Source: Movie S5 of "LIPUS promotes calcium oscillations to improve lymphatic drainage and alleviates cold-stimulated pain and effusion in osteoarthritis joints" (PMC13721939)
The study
The authors use a mouse model of knee osteoarthritis and cultured mouse lymphatic endothelial cells (line SVEC4-10) to study cold exposure, low-intensity pulsed ultrasound (LIPUS) and joint lymphatic drainage, including the role of the calcium channel TRPV4.

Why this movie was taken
It belongs to a pair comparing saline-pretreated cells with cells pretreated for 30 min with HC-067047 ("HC"), a TRPV4 inhibitor, both with LIPUS (1.5 MHz, 30 mW/cm2, 20% duty cycle). Cells are loaded with Fluo-4 AM (green, brighter when intracellular calcium rises) and filmed live by fluorescence microscopy. One panel; clock appears to be minutes:seconds, 00:00 to 20:00. "HC" is printed on the last frame but not the first; when and why it appears is unclear. White circles mark two cells. Temperature is probably 33 °C, but not stated for this movie. No scale bar visible.

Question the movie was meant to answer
How does calcium signal in individual cells behave over time under LIPUS when TRPV4 is inhibited?

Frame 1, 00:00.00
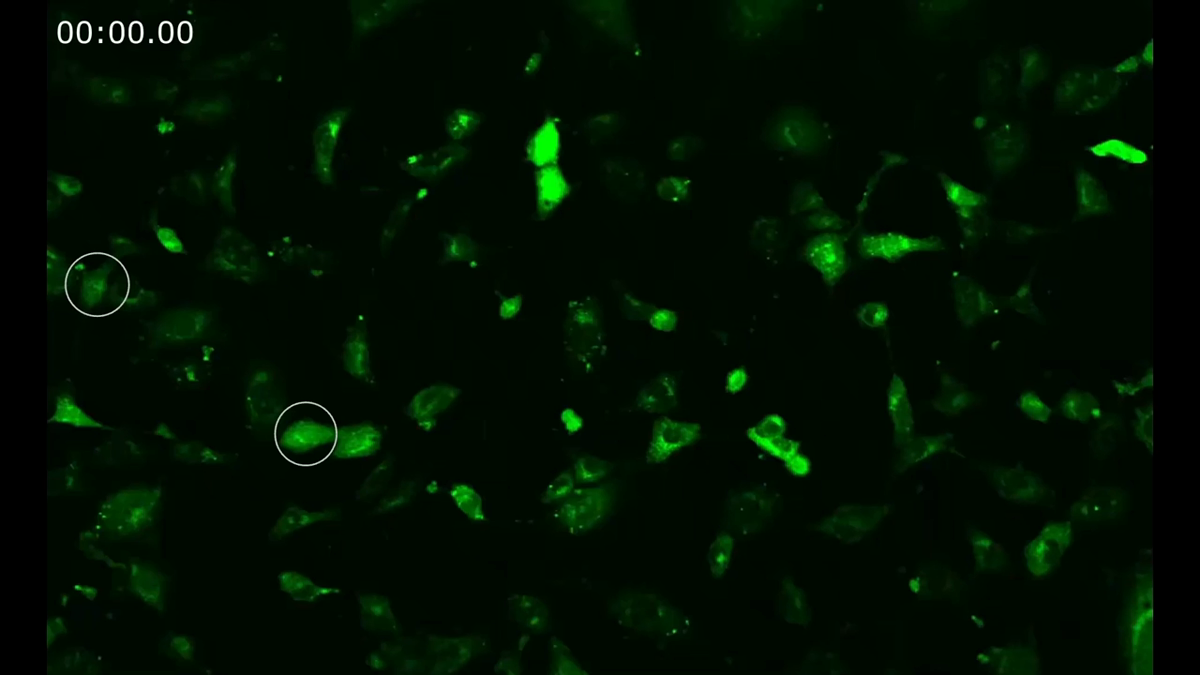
These are SVEC4-10 mouse endothelial cells, used here to stand in for the lining of joint lymphatics, and their resting calcium is being read before any response can be judged. Endothelial cells normally keep cytosolic calcium very low, with pumps sending it out of the cell and into the ER. In other endothelia, TRPV4 in the plasma membrane opens to warmth, swelling or mechanical force, and the calcium it admits can trigger ER release and nitric oxide synthesis. The experiment asks how much of the calcium response to LIPUS remains with TRPV4 blocked by HC-067047; stores, Piezo1 or other channels could still contribute.

At time zero the cells are sparse, spread or spindle-shaped, with few contacts, so this is not a sealed endothelial sheet. Most have a low to moderate Fluo-4 signal, including the two circled cells, one dim and one brighter beside a neighbour. A touching pair and a few compact cells are far brighter, possibly from high calcium, stress or damage. But Fluo-4 is not ratiometric, so dye load and cell thickness also differ between cells. Puncta and signal around darker nuclei probably reflect dye trapped in organelles. Only each cell's change from its own baseline will be informative.

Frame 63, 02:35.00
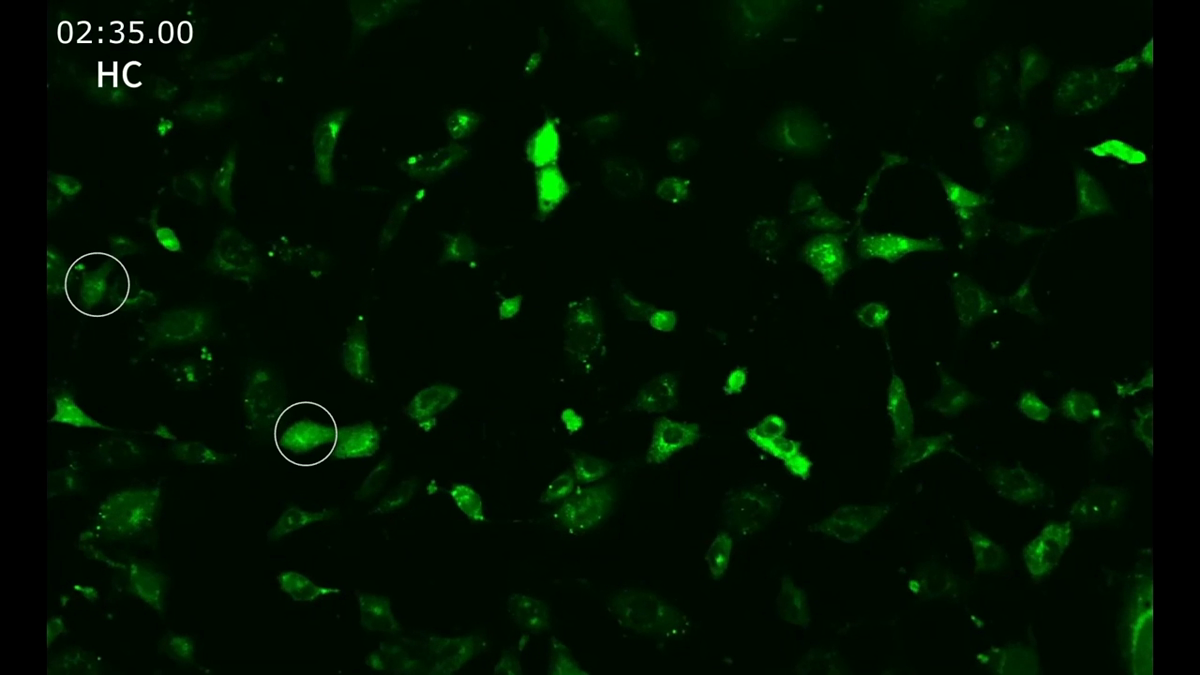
The cells are holding their calcium close to baseline: over these two and a half minutes the dim circled cell changes by only about 1%, the brighter one gains about 5% from roughly 01:30, and no distinct spike appears in either or passes between neighbours. Influx and leak from stores are probably still balanced by pumps returning calcium to the ER and out of the cell. The small gain is shared: cells across the field brighten by about 3%, up to 10% along one side and hardly at all on the other. An unstimulated 33 °C movie of the same study shows a similar early rise, so a slow shift in focus or lighting fits better than a calcium response.

The very bright cells also stay bright. That argues against a passing calcium spike at time zero and fits heavy dye loading or a sustained calcium load; their retained dye makes gross membrane rupture unlikely, though near-saturated cells could hide a further rise.

"HC" is displayed from 00:10 with no accompanying response. Since the inhibitor was given beforehand, it probably just labels the condition. The quiet fits TRPV4 block, but it could equally be unstimulated baseline, because the LIPUS start is not marked.

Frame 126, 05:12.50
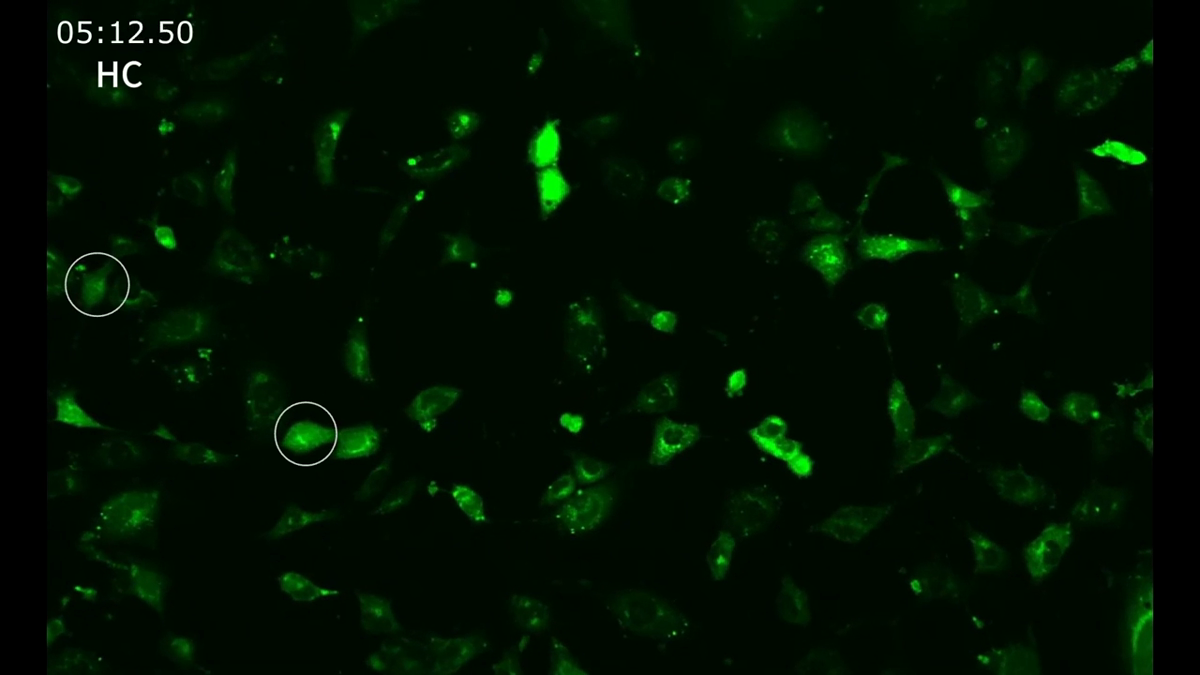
The cells still make no calcium response past five minutes: the brighter circled cell is back at its starting Fluo-4 level, the dim one is about 5% below it, and the brighter one and its touching neighbour show no shared rise. The early shared gain has reversed, and the field is starting to split, with cells on one side slightly brighter than at time zero and those on the other nearly 10% dimmer. Calcium removal would not be expected to follow a gradient across unconnected cells, so optics or uneven bleaching probably contribute, and a calcium climb of a few percent could be masked. This still fits TRPV4 block, but without a marked LIPUS start it cannot show that a response was prevented.

What changes is attachment. One small, compact cell near the middle of the field pulls in its irregular edge, becoming a smaller ball and shifting slightly, mostly in the last half minute, while its neighbours stay put. Its cortical actomyosin is probably contracting as its adhesions release, as in a poorly attached or dying cell. It shows no clear Fluo-4 flash as it rounds, and any brightness change there would be confounded by its changing thickness. One cell's rounding cannot be attributed to LIPUS or HC-067047.

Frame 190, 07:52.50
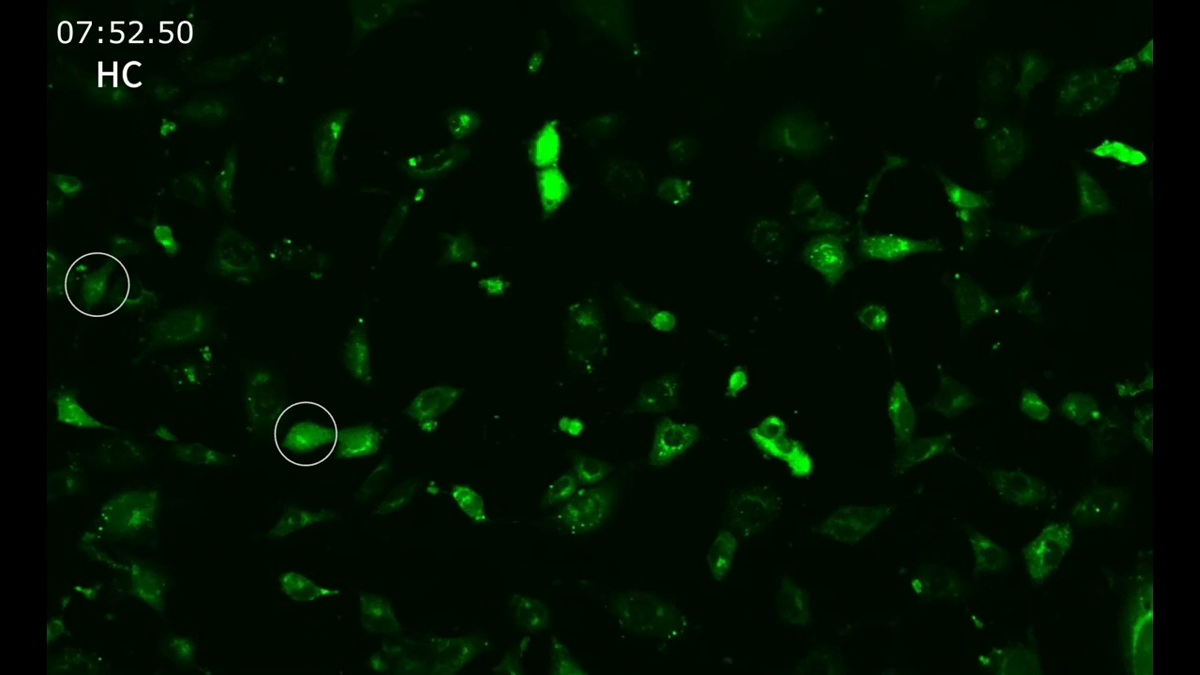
The dim circled cell makes the first distinct signal change, one small and short-lived rise. Just after 05:10 its Fluo-4 climbs by about 15% over some 40 s, holds until about 06:00 and falls back by 06:30. Its outline barely changes and adjacent cells do not share the rise, so a modest calcium transient is plausible, perhaps from ER release or a channel other than TRPV4, or through incomplete block. A single event this small could also be a local focus or video-compression effect. By 07:52 this cell is about 15% and the brighter circled cell about 12% below their starting signals, in line with a slow fade across much of the field; the brighter one and its neighbour show no rise. This is consistent with blocked TRPV4 entry, but also with a weak response or no LIPUS stimulus yet.

The small compact cell reverses its rounding: within about a minute it pushes out blunt lobes again, and by 07:52 it is irregular and displaced by roughly its own width. This weakens my earlier suggestion that it was simply detaching or dying. Its cortex probably alternates between contraction and protrusion, either as blebs, where pressure lifts membrane off weakened actin, or as actin-driven lobes of a loosely attached, motile cell. Dynamic blebbing early in apoptosis remains possible. A second compact cell, beside the dim circled cell, bulges into two lobes as its thin process fades back.

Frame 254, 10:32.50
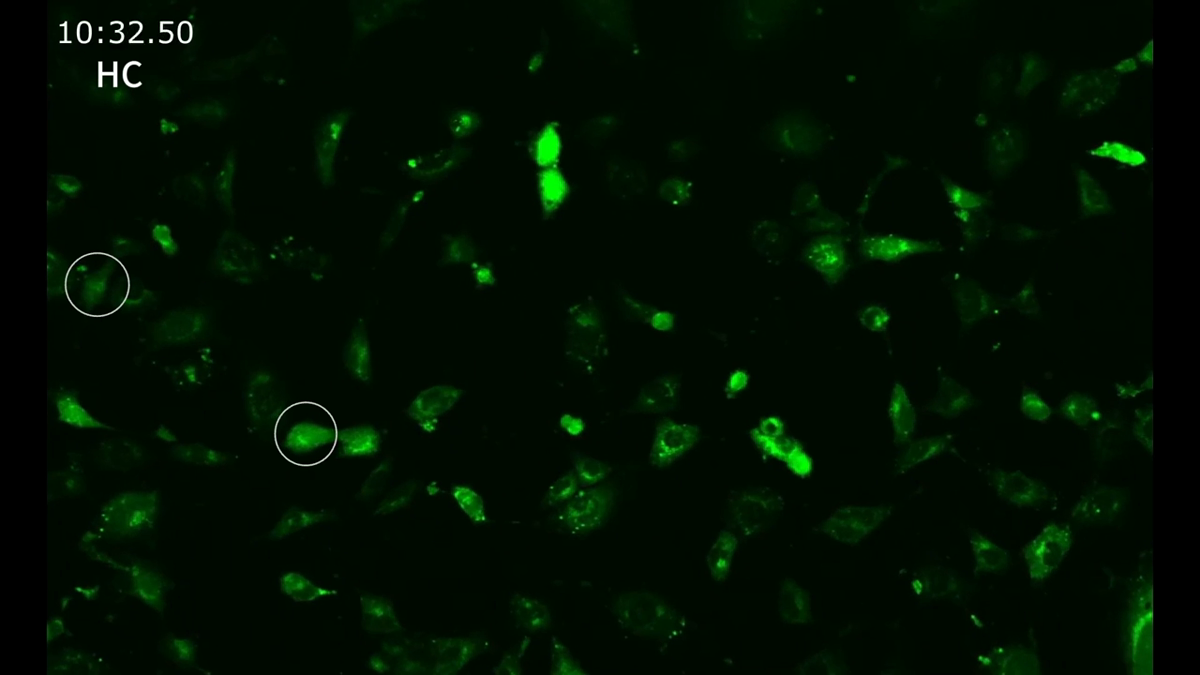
The spread cells still show no calcium rise beyond ten minutes, but much of the field has faded. The brighter circled cell is about 16% and the dim one about 28% below their starting signals, close to the typical loss of about 20%. The loss is graded: cells along one side of the field have lost about a third, while those on the opposite side are level or slightly brighter. Bleaching or dye extrusion may contribute, but the gradient across unconnected cells suggests that focus or illumination is also shifting. Slow changes in single cells are therefore hard to read, though an abrupt or large rise should still show. TRPV4 block remains compatible with this, but unproven.

The brighter circled cell's neighbour pulls away along much of their shared edge: mostly between 07:52 and 09:20, their contact narrows to about a third of its width. Neither cell flashes as this happens, so ordinary actomyosin tension, which can act through Rho kinase without a large calcium rise, is a likely cause.

The small compact cell pulls in its lobes again and keeps creeping toward the nearest spread cell, a little more slowly after about 09:15. Repeated rounding and lobing with net movement favours a weakly attached cell with active cortical actomyosin, though sustained blebbing in a dying cell still fits. It shows no distinct Fluo-4 flash.

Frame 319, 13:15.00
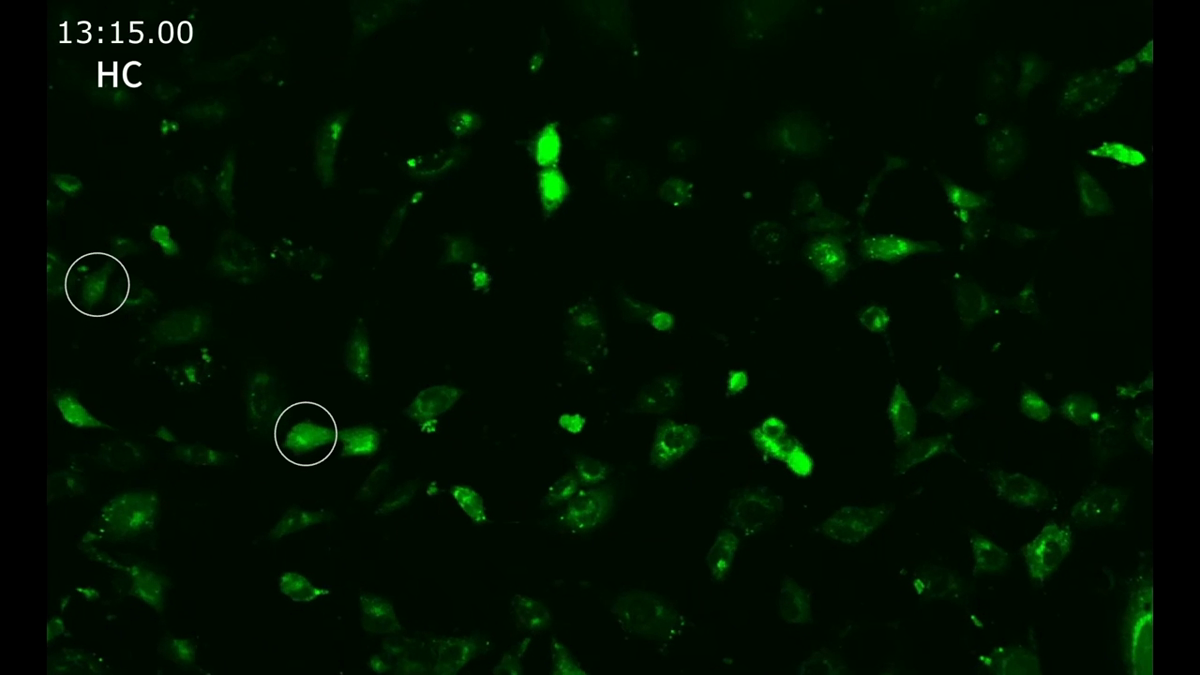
The spread cells still make no visible calcium response past thirteen minutes. The circled cells change little within this interval, ending about 17% (brighter) and 32% (dim) below their starting signals, and the brighter one shares no rise with the neighbour it still touches. Nothing new separates TRPV4 block from a missing or weak stimulus, and the saturated parts of the very bright cells remain uninformative.

The cortex of the small compact cells is active, and the activity involves more than one. One that has been two-lobed near the middle of the field buds smaller rounded lobes, while others roughen and reshape their edges, all with little net movement. Rounded lobes favour blebbing, probably from contractile pressure on a weakened cortex, over crawling, so early apoptosis or poor attachment regains some weight. These cells keep their dye, arguing against rupture, and show no distinct Fluo-4 flash. Among the spread cells, the brighter circled cell's neighbour keeps the narrowed contact left by its retraction.

A tiny dye-filled body, in view since about 10:20, crosses over a faint spread cell and on into open space at about one cell length per minute. The cell it crosses does not light up, so it is a moving object and not a calcium wave. An even smaller particle took a similar course through mid-field earlier, between about 06:00 and 09:00. The shared direction suggests both are carried by slow flow of the medium.

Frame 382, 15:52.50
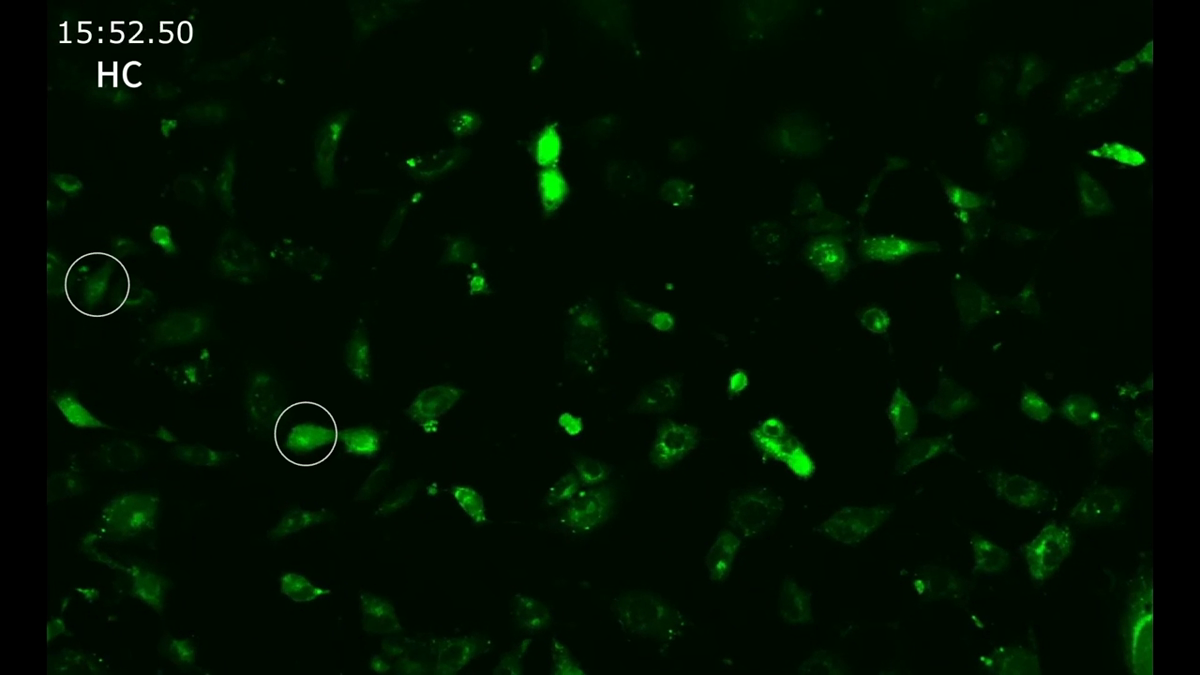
The spread cells remain without a visible calcium response near sixteen minutes. The circled cells fade slightly further, to about 21% (brighter) and 36% (dim) below their starting signals, without a transient. The brighter cell's neighbour draws in a little more. Its core looks brighter while its total signal does not rise, as expected if the cell body is thickening as it gathers in. The result is still compatible with TRPV4 block, but also with no effective stimulus.

The compact cells keep remodelling in place. The two-lobed one near mid-field draws its small buds back by about 14:35 and then largely keeps its form, while the two-lobed cell beside the dim circled cell gathers into one main body with a short trailing lobe. Lobes that merge back without the cell fragmenting suggest reversible blebbing, with cortical actin rebuilding and pulling membrane in. Early apoptosis is still possible, but no terminal breakup or dye loss is visible in these cells.

The tiny dye-filled body drifts on across open space at a similar pace and nears a teardrop-shaped cell, which does not brighten.

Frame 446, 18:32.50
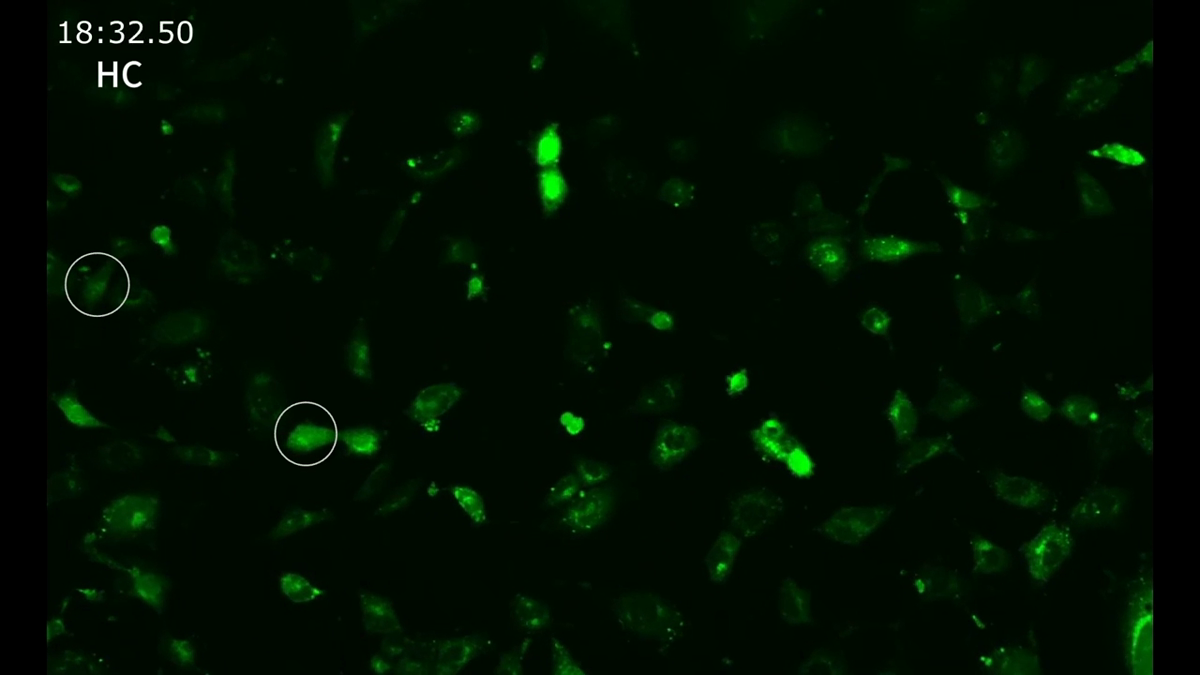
The spread cells still show no clear calcium response past eighteen minutes. The circled cells keep fading with much of the field, to about a quarter (brighter) and 45% (dim) below their starting signals, and neither makes a transient; the brighter one's contact with its retracted neighbour narrows no further. This remains compatible with TRPV4 block, and equally with no effective stimulus.

The tiny dye-filled body travels about two more cell lengths, past the tail of the teardrop-shaped cell and then along the edge of a faint spread cell, somewhat more slowly than before. It keeps its compact form and the cells it passes do not light up. Its retained Fluo-4 suggests a membrane-bound fragment, perhaps a shed bleb or apoptotic body, and its long one-way path fits drift in the medium, slowed near cell surfaces. It came into view far from the mid-field compact cells, so it does not show that they are breaking up.

The mid-field two-lobed cell largely keeps its form, the one beside the dim circled cell stays gathered into one body with its short tail, and the compact cell that crept to a spread cell has pulled in most of its lobes, suggesting that cortical remodelling is slowing.

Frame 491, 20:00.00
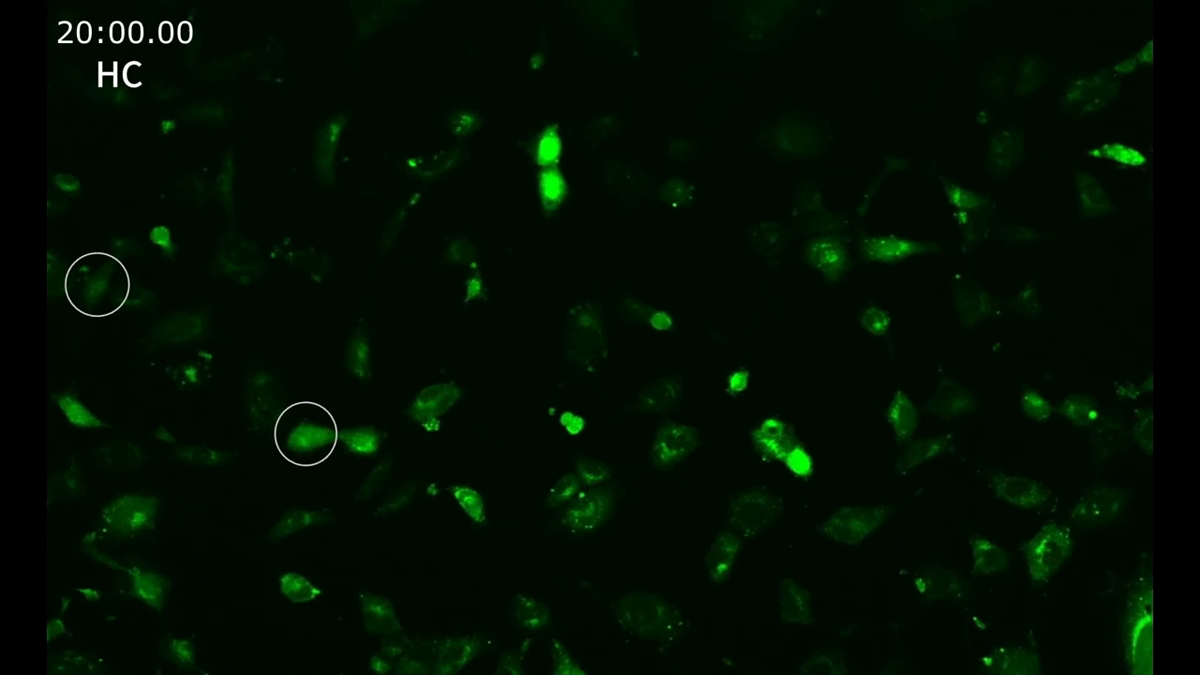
The spread cells end the recording without a sustained calcium rise, but much of the field is dimmer than at the start: the brighter circled cell has lost about 30% of its signal and the dim one about half. Each loss closely matches that of other cells in the same part of the field, and cells along one side are slightly brighter than at time zero. The gradient points to slow focus or illumination change as well as any bleaching or dye extrusion, so neither circled cell shows a calcium trend of its own. This is what TRPV4 block would predict if LIPUS was acting, though one movie cannot show that the inhibitor caused it. A slow calcium change smaller than this drift remains possible.

The tiny dye-filled body leaves the edge of the faint spread cell, so any hold there was weak. It crosses to the two-lobed compact cell by about 19:30, then slips around its side without visibly merging. That cell keeps its lobes and shows no Fluo-4 flash, so the body is not a bleb it has just shed. The body's fainter signal may mean dye loss or movement out of focus; continued travel in roughly the same direction favours drift over active motility.

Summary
SVEC4-10 endothelial cells keep cytosolic calcium low by pumping it out and into the ER. In other endothelia, TRPV4 lets calcium in when warmth or force opens it, and HC-067047 blocks that entry. Here, Fluo-4 reports each cell's calcium, but also its dye load, thickness and focus.

From 00:00 to 20:00 the spread cells make no visible sustained calcium rise. The dim circled cell makes one possible small transient, about 15% for about a minute from 05:10; the brighter one makes none, and no rise passes to its neighbour. After a shared gain of about 3% by 02:20, a typical cell fades by about 40%. The fade is graded, from more than half on one side of the field to a slight gain on the other. The brighter circled cell ends about 30% and the dim one about 50% down, like other cells around them.

Shape changes more than calcium. A small compact cell rounds by 05:12, lobes again by 07:52, and reaches a nearby spread cell by 10:32. A second compact cell is two-lobed by 07:52, and a third buds small lobes around 13:15. The brighter circled cell's neighbour narrows their contact to about a third, mostly between 07:52 and 09:20. From about 10:20 to the end, a tiny dye-filled body drifts across the field at roughly one cell length per minute, later more slowly.

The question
The movie answers this largely for these two cells. Under the HC condition, neither circled cell shows a large or sustained rise; the only candidate event is the dim cell's small one.

The saline movie gives the contrast. There, one circled cell nearly doubles its signal for about half a minute around 10:30, and the other flashes at about 08:00, 11:40, 15:00 and 17:40, reaching about 2.5 times its start. These rises stand clear of a similar background fade. In the 33 °C plus LIPUS movie, both circled cells also peak near nine to ten minutes. The contrast is what TRPV4 block predicts.

It remains limited. In each movie only two cells are marked, how they were chosen is unknown, and most other saline cells show no comparable flash. LIPUS onset is unmarked here, and no final ionophore step proves that the dye could still respond. The last minute and a half of the saline movie jumps back to an image resembling its start, so it should not be read as recovery. Other channels were not blocked: in other endothelial cells Piezo1 acts upstream of TRPV4 (PMC7948745). Traces from all cells, corrected for the graded fade and repeated across dishes, would improve the answer.

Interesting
First, cells retract beyond the compact subset. The very bright pair shrinks by about a third and becomes smoother, and the brighter circled cell's neighbour loses about 30% of its area. Typical cells shrink only about 5 to 7%, and about as much in the saline and unstimulated 33 °C movies. This probably reflects imaging or handling stress rather than HC-067047. I am confident of the shape change, not its cause; a culture imaged without dye or with less light would help.

Second, the dim circled cell's small transient may be residual calcium signalling under TRPV4 block, from stores or Piezo1. I am moderately unsure, since it is single and near the size of compression or focus effects. Raw images, a Piezo1 blocker and store depletion would test it.

Third, the small compact cell moves to a spread cell and is tapered beside it at 20:00. It may be a motile, weakly attached cell or a dying one. The displacement is clear, its fate uncertain. It travels in roughly the direction of the drifting particles at first, so flow may help push it; actin, annexin V and membrane-integrity markers would help.

